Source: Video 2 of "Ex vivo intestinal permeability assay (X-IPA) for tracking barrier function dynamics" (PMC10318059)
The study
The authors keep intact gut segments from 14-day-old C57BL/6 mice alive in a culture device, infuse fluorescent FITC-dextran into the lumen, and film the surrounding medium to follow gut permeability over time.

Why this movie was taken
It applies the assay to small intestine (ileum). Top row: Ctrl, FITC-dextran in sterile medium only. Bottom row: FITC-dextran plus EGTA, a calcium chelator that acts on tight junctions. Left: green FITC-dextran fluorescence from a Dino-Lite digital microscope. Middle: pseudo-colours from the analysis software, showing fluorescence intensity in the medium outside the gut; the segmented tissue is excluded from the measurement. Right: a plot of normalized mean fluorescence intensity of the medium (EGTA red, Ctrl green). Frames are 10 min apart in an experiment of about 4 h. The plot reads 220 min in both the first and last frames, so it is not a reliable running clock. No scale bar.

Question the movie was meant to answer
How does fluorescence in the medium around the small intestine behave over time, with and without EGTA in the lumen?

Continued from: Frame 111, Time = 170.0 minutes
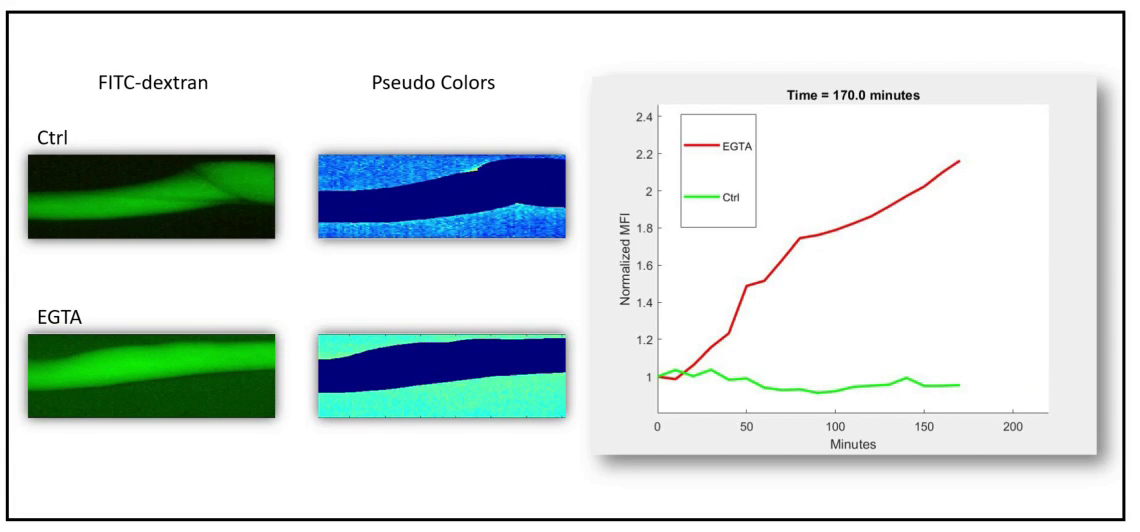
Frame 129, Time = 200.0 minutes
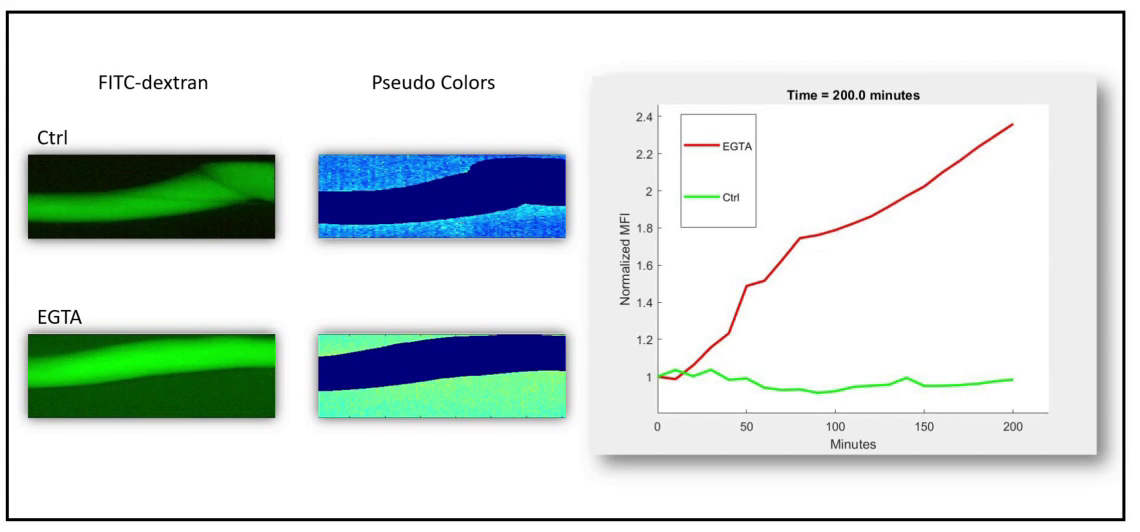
The EGTA-treated epithelium keeps leaking at a steady pace: its normalized medium signal climbs almost linearly from about 2.16 to 2.36, roughly 0.07 per 10 min. The gut shifts toward the edge of the view, so less medium is sampled along one flank, yet the slope hardly changes and medium far from the wall brightens too. That supports real accumulation of escaped dextran through a barrier that shows no sign of resealing. The lumen also brightens and its bulge smooths into a more even tube, probably as fluid redistributes or infusion refills it. This keeps the gradient steep.

The control barrier still largely holds, but its signal creeps from about 0.96 to 0.99, and medium far from the fold creeps with it, so local tissue glow explains this drift poorly. The control lumen brightens as well, by about 9% along its straight part. Slow basal dextran passage, general glow from that lumen or illumination drift could each produce the creep. Because the control brightens inside with so little change outside, lumen glow probably accounts for only a small part of the EGTA rise. The control level remains below its starting value, so there is no clear loss of barrier function.

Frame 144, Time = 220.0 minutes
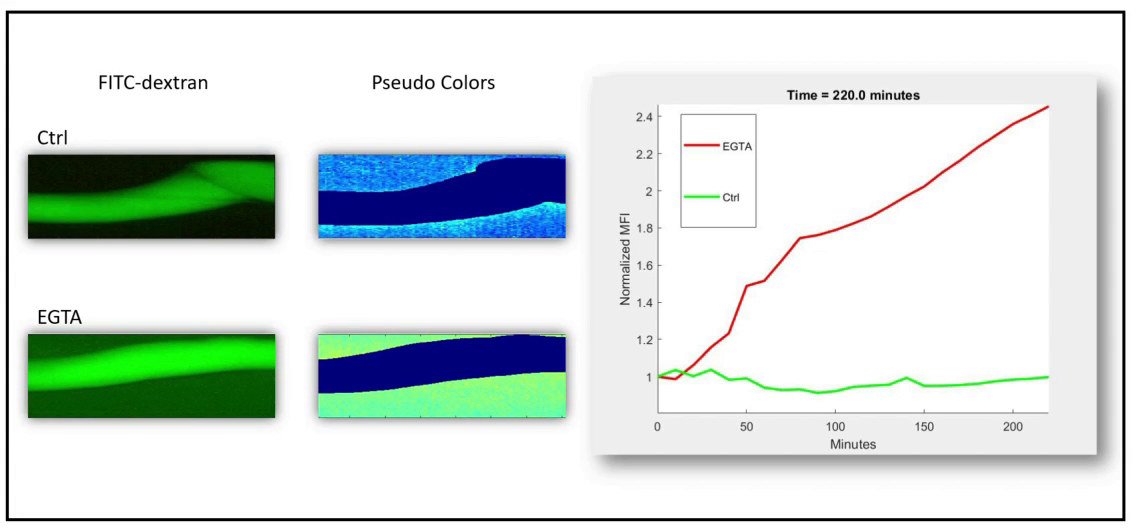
The EGTA-treated epithelium is still leaking when the recording ends: its normalized medium signal rises from about 2.36 to 2.45, in two similar steps of roughly 0.05 per 10 min, down from about 0.07. The pace has slowed and recovered before, so this small drop does not establish junction resealing or a falling gradient. The lumen is now so bright that much of it is at the top of the recorded range, so dextran is still available to leak but its level can no longer be followed. The wall bulges gently mid-segment, probably through contraction or infusion. Medium remains bright on both flanks with no jet, again fitting diffuse paracellular escape, although these images cannot show the junctions or rule out enterocyte loss.

The control epithelium holds to the end. Its straight lumen is nearly half again as bright as at 50 min, yet its medium ends near 1.0, its starting level, so the late upward creep amounts to no net detectable leak. With one segment shown per condition, the contrast supports calcium-dependent sealing in the ileum, but whether the barrier could recover was not tested here.

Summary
The ileal epithelium normally keeps large luminal solutes inside, because tight junctions seal the gaps between enterocytes. In cultured intestinal cells, calcium removal disrupts E-cadherin adhesion and these junctions come apart (PMC1444913); the movie shows only the resulting dextran escape. Both segments carried FITC-dextran. The EGTA-treated gut showed no net leak at 10 min (normalized medium signal 0.99), rose slightly at 20 min (1.07), and was clearly leaking by 30-40 min (1.16-1.24). A burst took it to 1.49 at 50 min, as a bright bulge formed in the gut. It reached 1.74 at 80 min, slowed to 1.86 at 120 min, then sped up to 2.36 at 200 min and 2.45 at 220 min. Medium well clear of the gut brightened about 2.9-fold, evenly along the tube and without a jet. The control stayed between 0.92 and 1.04, ending at 1.0. Its brief rises at 10, 30 and 140 min came with bright patches beside the fold and not with brighter medium elsewhere, so they were probably tissue glow. Both tubes bent and shifted, probably through muscle contraction or infusion pressure. The panels are separate clips: the opening control pictures show the end of the experiment, and the control map trails the plot by one reading for most of the film.

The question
Medium fluorescence around the control ileum stays near baseline, whereas with luminal EGTA it rises after a short lag to about 2.45 times baseline, without a plateau. The movie answers this descriptive question clearly. The rise is present in medium that never lies near tissue, so it does not depend on how the gut was outlined. The intensity maps appear to use different scales for the two guts, so only changes within each row should be compared. Lumen glow is a minor contributor: the straight control lumen brightened by nearly half after 50 min while its medium moved only a few percent. The mechanism is only partly answered, because junctions are not visible and one segment per condition shows no variability.

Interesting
First, the EGTA leak changes pace. The largest step, about 0.25 in 10 min between 40 and 50 min, comes with the bulge, and a near-pause follows; both appear in medium far from the gut. Rates then run about 0.03 per 10 min from 90 to 120 min and about 0.06 later. Contraction may squeeze dextran through loosened junctions. In Caco-2 layers without muscle, dextran flux under EGTA was mostly steady (PMC12363289), which fits a mechanical cause for the unevenness. I am confident of the curve but not the cause; pressure recording and a muscle blocker would test this.

Second, the EGTA segment keeps changing posture through 220 min, so its muscle may still contract despite luminal chelation. If so, calcium loss may be confined largely to the epithelium. Confidence is low, since infusion could move it; faster filming with nifedipine, plus serosal calcium measurement, would help.

Third, the control medium sags to 0.92 at 90 min and recovers by 220 min, even far from the gut. The control colon in the paper's ethanol movie follows a similar dip and recovery, so this is probably a drift of the assay (illumination, bleaching or mixing) rather than a barrier change, and it sets a floor of roughly 10% for detecting leak. A dish with no gut would test it.

The leak looks diffuse, but mixing hides sources. ZO-1 and E-cadherin staining and a calcium washout would separate reversible junction opening from enterocyte loss. Dextran sizing would need large probes, since EGTA let 4 and 10 kDa dextran through Caco-2 layers about equally (PMC12363289).

